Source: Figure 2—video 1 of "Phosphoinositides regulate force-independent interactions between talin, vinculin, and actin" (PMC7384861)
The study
The authors purify full-length human talin2 and vinculin, two focal adhesion proteins that can each fold into an autoinhibited form, and mix them with actin and synthetic membranes to study how they interact without applied force. There are no cells.

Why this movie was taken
It is part of the tests of talin2 and vinculin with actin in solution, without lipid membranes. Rabbit skeletal muscle actin (0.6 µM; 10% labelled with ATTO488, 0.5% biotinylated) polymerizes in a flow chamber with a PEG/biotin-PEG-coated, neutravidin-treated coverslip, filmed by TIRF microscopy. Only actin is fluorescent (shown in white); talin2 and vinculin are unlabelled. Left panel: 1 µM talin2 with 1 µM wild-type vinculin. Right panel: 1 µM talin2 with 1 µM vinculin 2A (N773A,E775A), a mutant with a weakened head-tail autoinhibitory interaction. Images were taken every 15 s; the printed clock runs from 0 to 900 s. Scale bars 5 µm.

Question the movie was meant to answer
How do actin filaments form and arrange themselves over time with talin2 plus each form of vinculin, and do the two conditions differ?

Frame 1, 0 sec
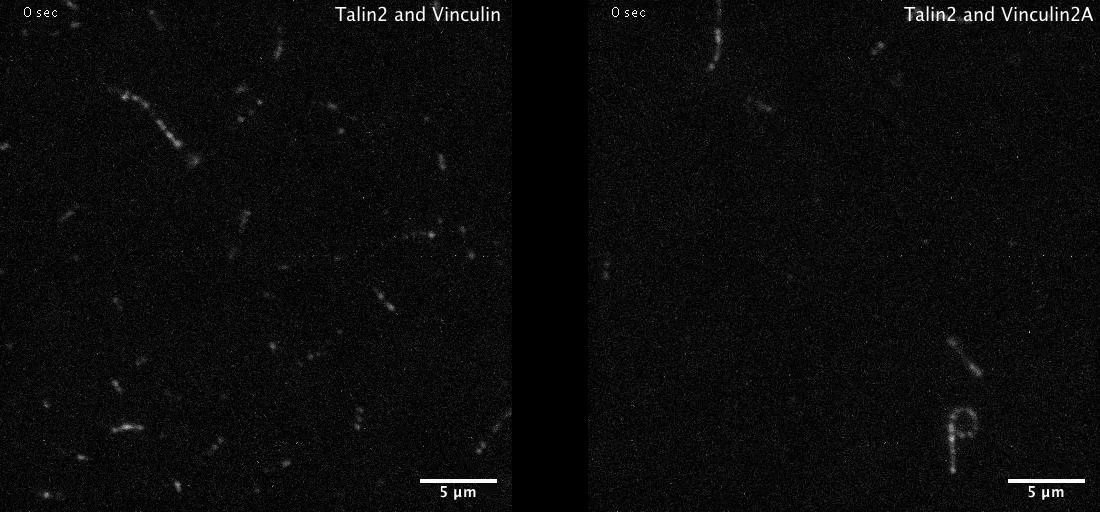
Purified actin is assembling here in a cell-free mix. Monomers slowly form nuclei, then add mainly at the fast-growing barbed ends, and a few biotinylated subunits tether filaments to the neutravidin surface where TIRF can see them. Unlabelled talin2 and vinculin must be inferred from what actin does. From other work, talin's rod carries actin-binding sites and helical bundles that hide vinculin-binding sites. Vinculin's head binds those sites, while its tail can bind and bundle F-actin but is masked by the head. The 2A mutations loosen that clasp, so the comparison asks whether opening vinculin, without applied force, lets the pair engage and organize actin.

Polymerization is already under way at clock 0 but sparse. With wild-type vinculin, many short filaments lie scattered and randomly oriented, with one several micrometres long. With vinculin 2A there are only a few, including one with a loop about 2 µm across. Actin is stiff on that scale, so something probably holds the bend, either surface tethers or a crosslink where the filament meets itself. The beading fits sparse labelling. I see no clear bundles, and the difference in filament number could simply reflect start time or field choice, so it is not yet an effect of the mutant.

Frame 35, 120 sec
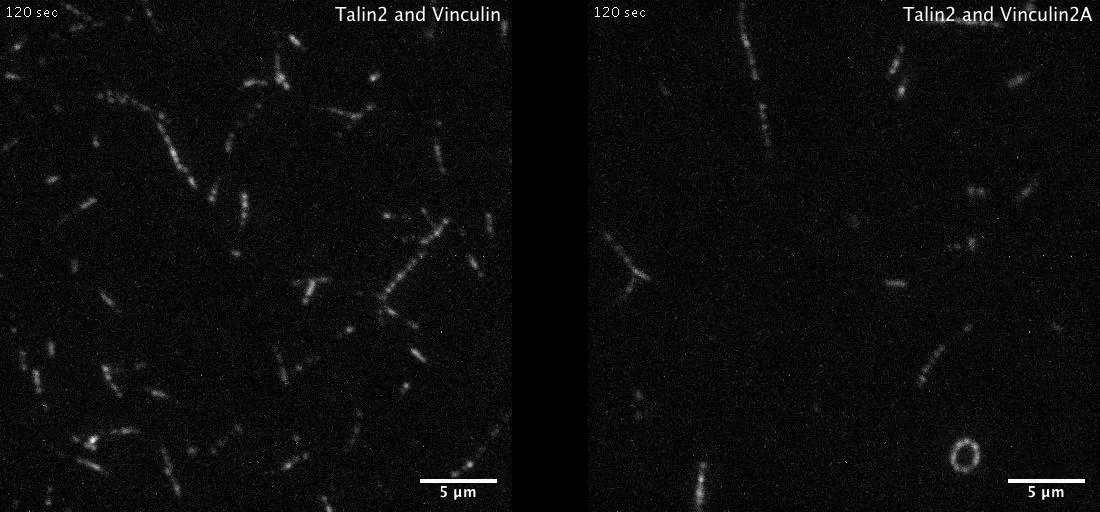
With vinculin 2A, the looped filament winds its tail into the loop. The loop rolls about 2 µm toward the tail's tip, more than half of that in the first 15 s, while the tip itself moves less than 1 µm. By 105 s only a closed ring remains. The ring keeps its diameter and gains about 60% in brightness, while loop and tail together gain only about 10%, so most of the tail has come to overlap the ring instead of being severed and lost. A surface tether may hold the tip, but self-crosslinking better explains a mobile loop. Talin2 with opened vinculin probably forms bonds that slide or re-form, and each added contact helps pay for bending stiff actin. No motor is present; in other work a non-motor crosslinker, anillin, slides actin filaments to lengthen their overlap (PMC8319318).

Elsewhere, a filament about 3 µm long settles beside a shorter one at 45 s, and by 75 s the two have met and joined as a pivoting Y. A bright, thick rod, possibly a small bundle, also reaches the surface.

With wild-type vinculin, filaments become more numerous and many lengthen. They mostly hold position and cross at varied angles; a few contacts brighten, but none form rings. Polymerization therefore proceeds, while ordered bundling is not clear.

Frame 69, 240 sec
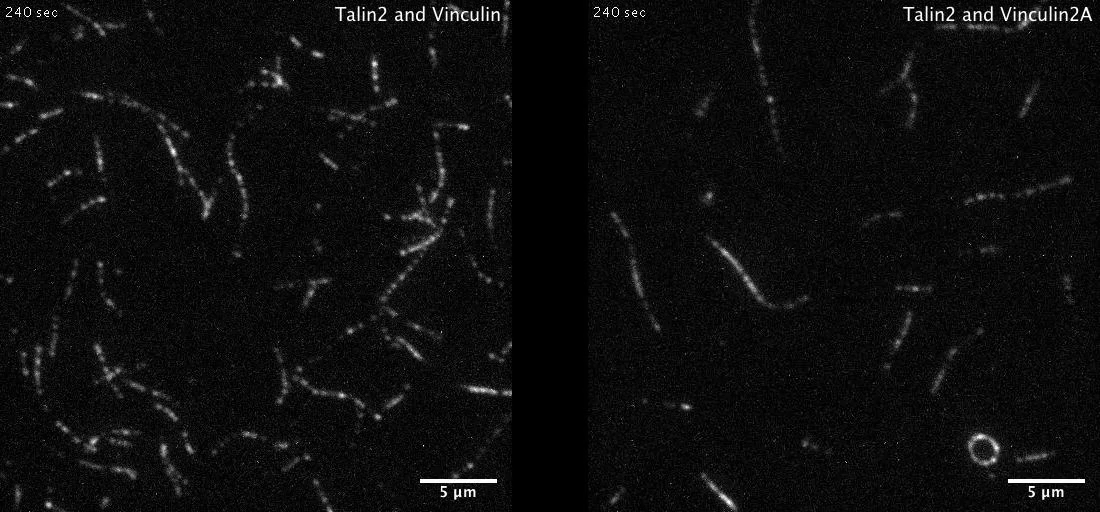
With vinculin 2A, filaments are now joining along their lengths. The Y holds until 165 s, but at 180 s its arms lie in one line whose middle third is brightest, as expected if two staggered filaments zipped into overlap within 15 s. Thermal motion probably brings the arms together, and open vinculin tails or talin's actin-binding sites then hold them side by side. Such speed is plausible: in other work vinculin activated by a talin peptide zips filaments at about 0.6 µm/s (PMC7682986). The ring stays closed, about 2 µm wide, and shifts slightly, so its bent state is stable.

Between 210 and 225 s a structure about 7 µm long appears with a bright shaft and a dim, curved end. At 0.6 µM actin, a filament should add only about a quarter of a micrometre in 15 s, so it probably assembled in solution and landed, perhaps as a bundle with a single-filament tip.

With wild-type vinculin, more filaments lengthen in place, mostly crossing without aligning. One bright rod arrives by 195 s, and in the same interval a filament's visible end gains about 3 µm and meets a cluster that brightens, then partly dims by 240 s. Capture and occasional bundling are therefore possible there too.

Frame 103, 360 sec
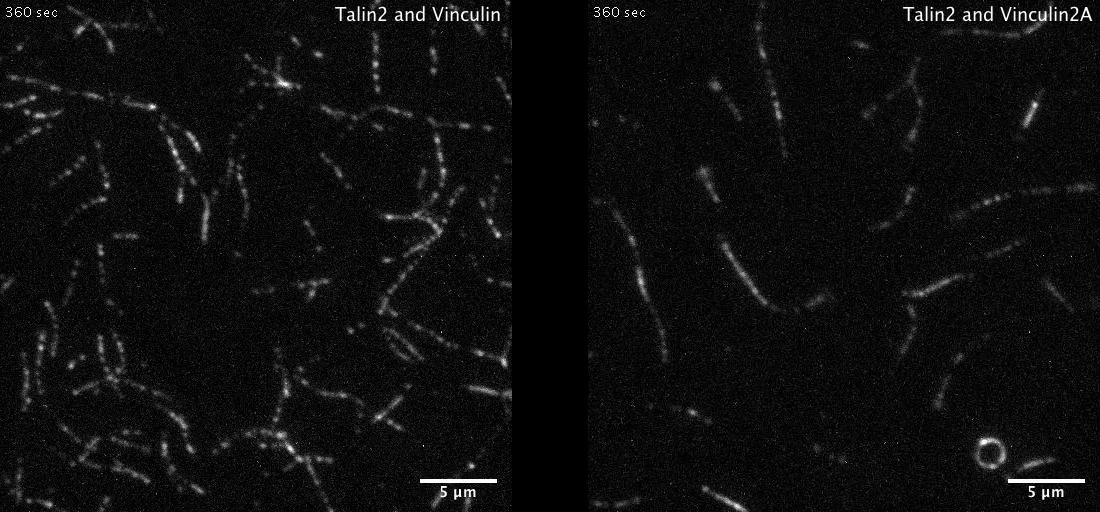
Both mixtures keep polymerizing, and with vinculin 2A preformed lengths of actin join faster than monomers could add. A short filament there doubles its visible length from 2.5 to about 5 µm between 255 and 285 s, roughly five times normal barbed-end growth, so a suspended part settled or a second piece joined it. It then swings about one end until, by 330 to 360 s, it points toward a dimmer filament without touching it; thermal motion can align neighbours before any crosslinker holds them. Nearby, a short rod brightens with little lengthening, first as a spot at 255 s and then along most of its length by 360 s. An overlap spreading along a second or folded filament would do this, though the rod settling deeper into the TIRF field could contribute. The ring keeps its size, but a fork stays splayed, so contact does not always lead to zipping.

With wild-type vinculin, filaments mostly grow in place and cross. One converging pair does extend a bright shared shaft by about 1.5 µm in 120 s, close to normal barbed-end growth at 0.6 µM actin. Parallel growth is therefore possible here too, and the difference looks like one of degree.

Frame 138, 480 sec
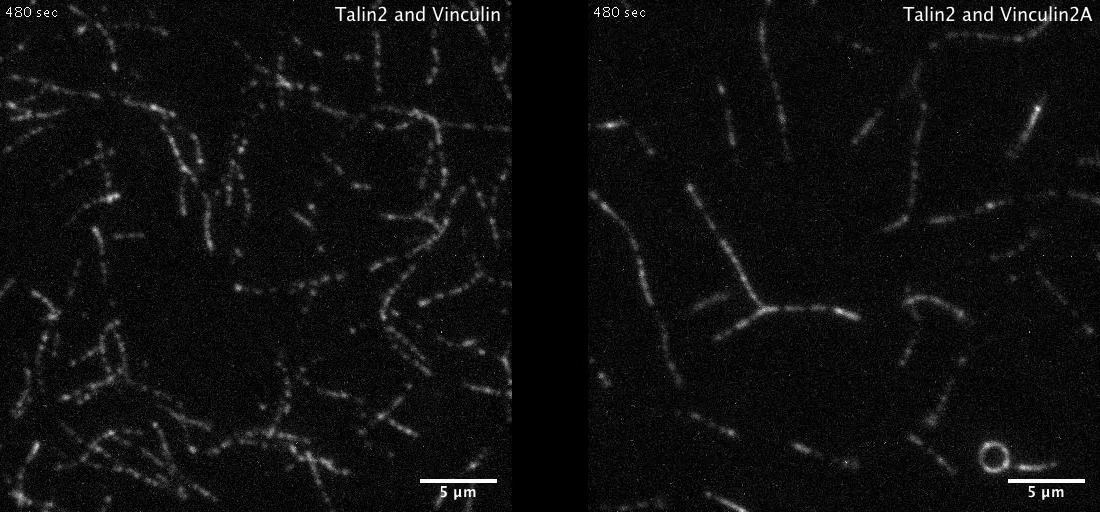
With vinculin 2A, the mixture is now building larger assemblies by capturing preformed pieces, faster than monomer addition could. A short, bright filament or small bundle settles beside the bend of the long bent structure at 420 s. By 435 s it is attached there, making a three-armed junction that persists to 480 s. One arm brightens at its tip, so part of the newcomer, or another short filament, may have zipped along it. Meanwhile a separate short filament swings round and aligns with the opposite end, which then straightens. Overlap crosslinking, probably by open vinculin tails or talin, could explain this, though end-to-end annealing is also possible. Growth continues too: the bright rod gains a dimmer extension, like one filament outgrowing its bundle, while the ring persists.

A single attachment still allows movement. The swinging shaft touches a neighbour at one end and pivots there, and by 480 s it has turned away from the dimmer filament it pointed toward.

With wild-type vinculin, filaments mainly elongate and cross in place. Two that meet nearly at a right angle do come to share a bright bend by 450 s, so lasting end contacts form there too, but no branched assembly like the 2A junction appears.

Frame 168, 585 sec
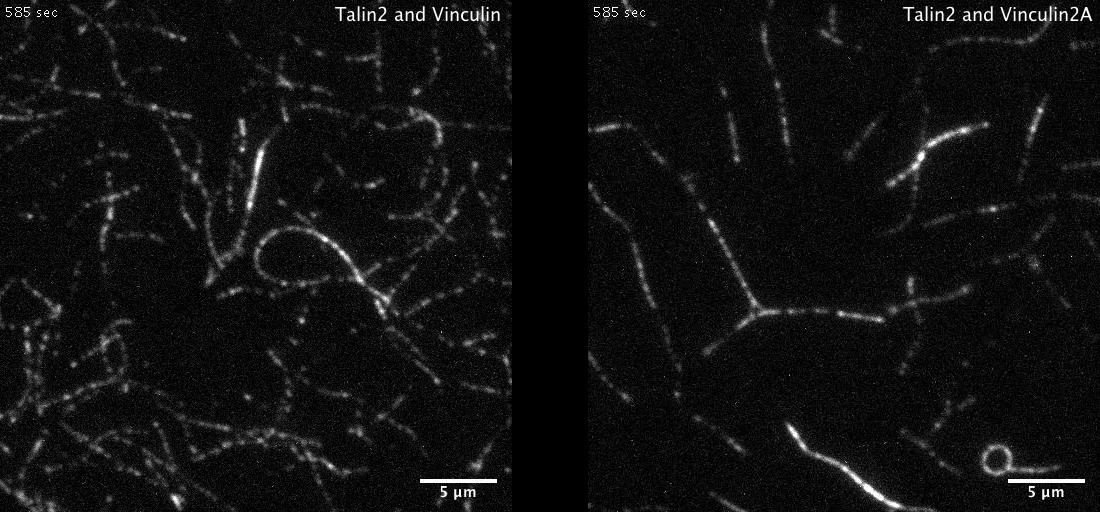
Bundles assembled in solution now reach the surface in both mixtures: wild-type vinculin with talin2 does not exclude ordered bundling.

With wild-type vinculin, a bright-tipped structure appears by 540 s as the second arm of a V, joined near an existing filament's end. A hooked end appears on another surface filament at 555 s, and by 570 s a thick, bright arc joins it, closing a loop several micrometres across whose thin lower side is that earlier filament. Arm and arc appear far faster than the roughly 16 nm/s expected from barbed-end growth, so they arrived preassembled. Talin's actin-binding sites, or a minority of opened vinculin, may crosslink them.

With vinculin 2A, a bundle enters by 540 s beside a filament already on the surface, the two look forked at 570 s, and they are one bright line by 585 s, consistent with zipping. Another, about 7 µm long, lands across a filament. The three-armed junction takes in its short neighbour by 510 s, while one arm gains nearly 2 µm, about normal elongation. The ring persists and, by 525 s, a rod beside it has lengthened until one end meets its edge, where it stays.

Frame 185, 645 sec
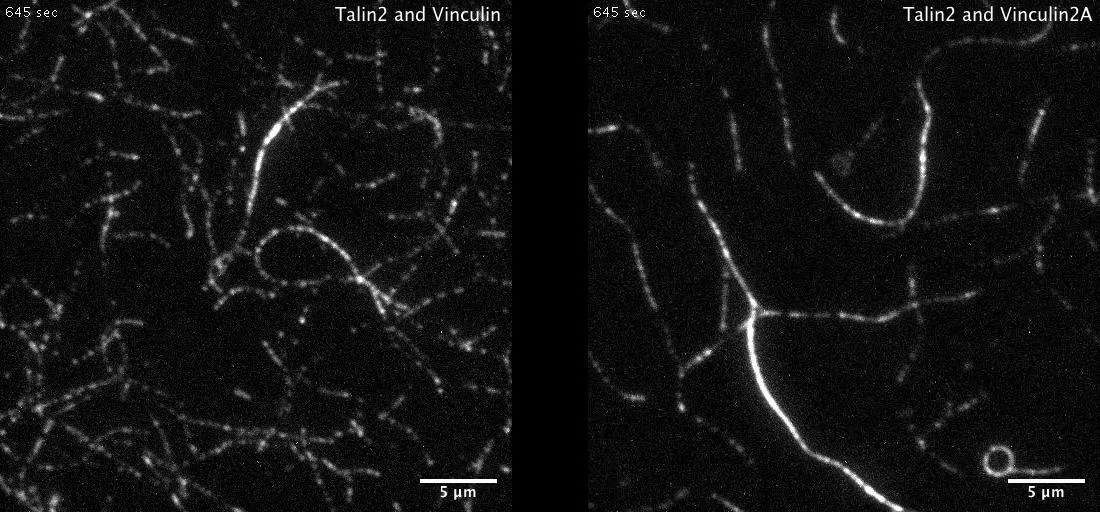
With vinculin 2A, preformed bundles and filaments are now linking into a network. The thick bundle that zipped at 585 s reaches the three-armed junction between 630 and 645 s, gaining about 6 µm of visible length in one 15 s interval. Barbed-end growth would supply only about a quarter of a micrometre, so a suspended part probably swung down and was captured. The upper arm nearly doubles in brightness at once, suggesting overlap along it. The long side arm becomes continuous with its neighbour, by overlap or annealing. On the other side, a filament that lands by 630 s braces the upper arm by 645 s, and a bright piece in line with the lower arm now meets a long filament beyond it.

The bundle that landed across a filament doubles its visible length to about 16 µm by 600 s and now largely follows that filament's path: its lower part settles in a deep bend, and its upper end swings into line by 630 s. Multiple crosslinks by opened vinculin tails or talin could pay this bending cost.

With wild-type vinculin, the V's bright arm gains about 5 µm by 615 s, ending in a splayed tip, again as if preassembled filaments landed. Its other filaments mostly stay crossed, so the contrast remains one of degree.

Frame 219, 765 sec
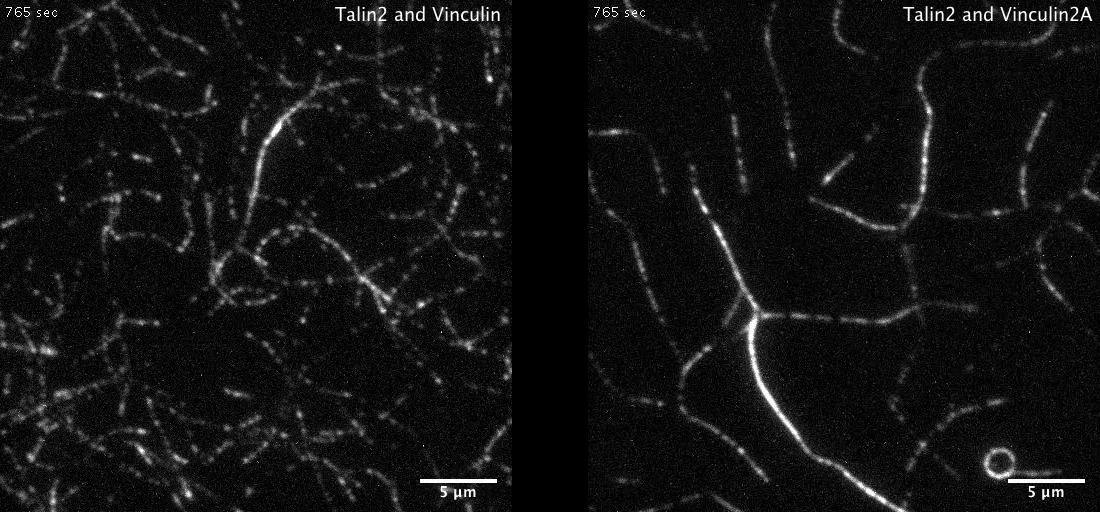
Captures by the largest bundles now slow, and both mixtures mainly remodel contacts while filaments elongate. With vinculin 2A, the thick bundle and three-armed junction hold their shape, so their crosslinks, or surface tethers, are durable. The bright piece beyond the lower arm becomes one smooth curve with the long filament it met. Between 705 and 720 s that filament's lower 4 µm brightens more than threefold, far too fast for growth, as if other filaments landed along it. Its free end gains about 2 µm over 120 s, close to normal barbed-end growth. A faint filament crossing the junction's long side arm grows about 1.3 µm toward the deeply bent bundle but is still about 1 µm short.

Nearness alone does not make a bond. The bent bundle's free end comes within about half a micrometre of a short filament at 675 s, without a clear join, then swings away by 690 s and straightens, although the main bend remains. The ring persists.

With wild-type vinculin, the thick shaft also endures. By 705 s the loop's edge meets filaments at the V's base, and that contact lasts. The loop's bright side dims by about a third while its thin side and the 2A upper arm do not, so some of its filaments may be leaving or lifting from the surface. Most neighbours still cross rather than zip, so durable crosslinking occurs in both mixtures but organizes more of the visible actin with 2A.

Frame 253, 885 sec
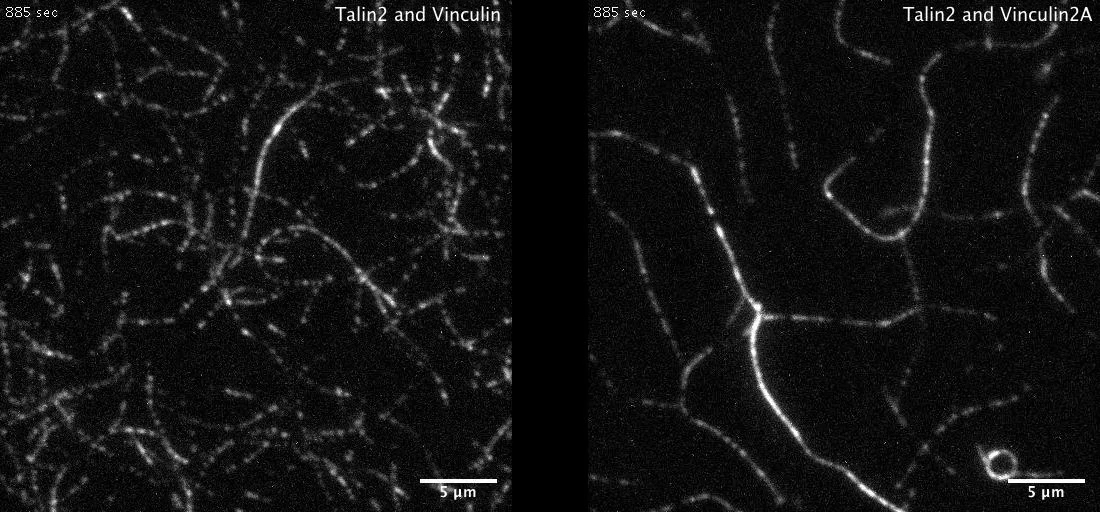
With vinculin 2A, the network resumes joining filaments, so the slowdown I described at 765 s was a pause. Between 825 and 840 s a neighbouring filament, whose end had pointed away, swings onto the free tip of the thick bundle's upper arm and stays. The arm brightens only near its tip, a rise already under way at 810 s, so this is mainly an end contact and not a long zip. By 810 s the bent bundle's tip swings onto the short filament it had missed at 675 s, forming a hook that lasts to 885 s. The faint filament reaches the bent bundle by 840 s, another growing end meets the lower link by 855 s, and two ends below it join by 795 s. Growth and thermal swinging thus both bring filaments within reach, and crosslinkers then probably hold them. By 810 s the ring gains a spur that lengthens to about 1 µm, either a captured filament or a projecting end. Free ends still add about 1.5 to 2 µm in 120 s, near normal barbed-end growth.

With wild-type vinculin, the thick shaft persists. A bright rod reaches crowded crossings several micrometres from it by 780 s, and a bent one by 885 s. A filament near the V brightens along about 5 µm by 795 s and is linked to the V's base by 810 s. Captures therefore occur here too, but most filaments still cross without zipping. Open vinculin probably makes capture likelier, although the higher filament density here complicates comparison.

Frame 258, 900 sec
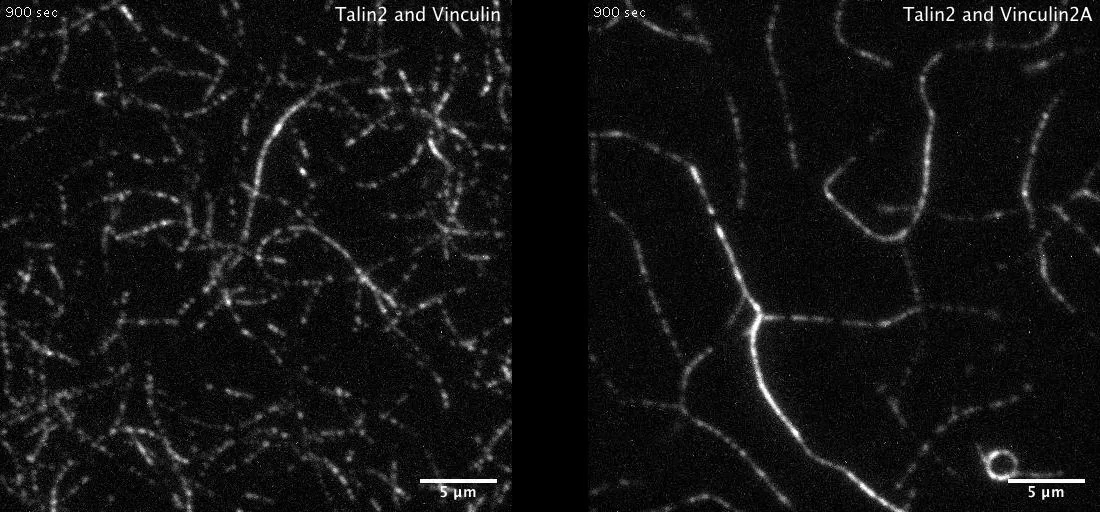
Both mixtures end with their crosslinked structures intact, and almost nothing rearranges in these last 15 s. With vinculin 2A, the thick bundle, its three-armed junction, the hook and the spurred ring all hold, so these contacts outlast the jitter of free filament ends. A free filament end near the bundle advances by at most about half a micrometre, compatible with continued barbed-end growth.

With wild-type vinculin, a short, bright piece of actin appears near the thick shaft, probably landing from solution, but it does not join the shaft. The shaft and the loop's bright side persist, while most filaments still cross without merging.

Over 900 s, both mixtures polymerize actin, but talin2 with opened vinculin gathers more of it into bundles, junctions and a ring, without applied force: at the end about 8% of visible filament length is bundle-bright, against about 2% with wild-type vinculin. This fits exposed vinculin tails crosslinking filaments, though without talin-only or vinculin-only panels, the movie cannot separate their contributions.

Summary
Purified actin nucleates and elongates while unlabelled talin2 and vinculin hold filaments that meet by diffusion; no motor pulls them. With wild-type vinculin, scattered short filaments at 0 s become a dense, mostly crossing meshwork by 585–900 s. A bright-tipped shaft and a bright arc, probably preassembled in solution, land at 540–570 s; the arc closes a loop with a filament already there, and the shaft lasts to the end.

With vinculin 2A, fewer filaments become more connected. A tailed loop closes into a ring by 105 s, and a Y-shaped pair zips between 165 and 180 s. A three-armed junction forms by 435 s, captures a thick bundle by 645 s and persists. A bundle landing near 585 s settles into a deep bend by 630 s; its tip swings past a short filament at 675 s without a clear join and joins it by 810 s. Nearness alone is thus not enough, while contacts once made mostly last. Visible free ends grow near normal barbed-end rates, so most reorganization comes from capture, probably by exposed vinculin tails, talin's actin-binding sites or both.

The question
The movie answers this partly. Actin polymerizes in both mixtures, but the filaments arrange differently. With wild-type vinculin they mostly cross in a crowded meshwork with a few bundles (585, 765 and 900 s). With vinculin 2A, more of the visible actin lies in thick bundles, a lasting junction and a ring. The share of bundle-bright filament is small in both until about 480 s; from 645 s it is roughly four times larger with 2A (about 11% against 3% at 645 s, 8% against 2% at 900 s), largely because of two big bundles. Two other fields of the 2A mixture also show filaments zipping together and bundles landing. This supports the idea that loosening vinculin's head-tail clasp promotes crosslinking without applied force; in cells, too, opening either protein suffices for talin and vinculin to bind without force (PMC7039207). The contrast is one of degree. Wild-type vinculin is shown in one field only, filament density differs from 0 s, and without single-protein panels the movie cannot assign the crosslinking to talin2, vinculin or their complex.

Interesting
1. With 2A, a filament's tail disappears into its loop as the ring brightens by about 60%, while total actin in loop and tail rises only about 10% (0–120 s). Tail actin therefore moved into the ring. Crosslinks that slide or re-form could pay for bending without a motor, as anillin lengthens actin overlaps (PMC8319318). Ring closure is clear; the mechanism is a moderate-confidence guess. Two-colour actin, faster imaging and crosslinker dilution could test it.

2. Filaments are sparser with 2A throughout. Activated talin-vinculin complexes can nucleate and cap filaments in other work (PMC11532549), though near-normal growth here argues against strong capping. Bundling might instead gather filaments or keep them off the surface. Start time, tethering or field choice could also explain it, so confidence is low. Replicate fields, pyrene-actin assays and sedimentation would separate these.

3. Wild-type vinculin with talin2 still permits a durable shaft and a loop. Elsewhere, full-length vinculin left actin organization unchanged unless a talin peptide activated it (PMC7682986), so talin2 may crosslink actin itself or open a few vinculins. Persistence is clear, but the cause is not. Talin-only and vinculin-only controls, a tail mutant defective in actin binding, and labelled vinculin could locate the crosslinker.

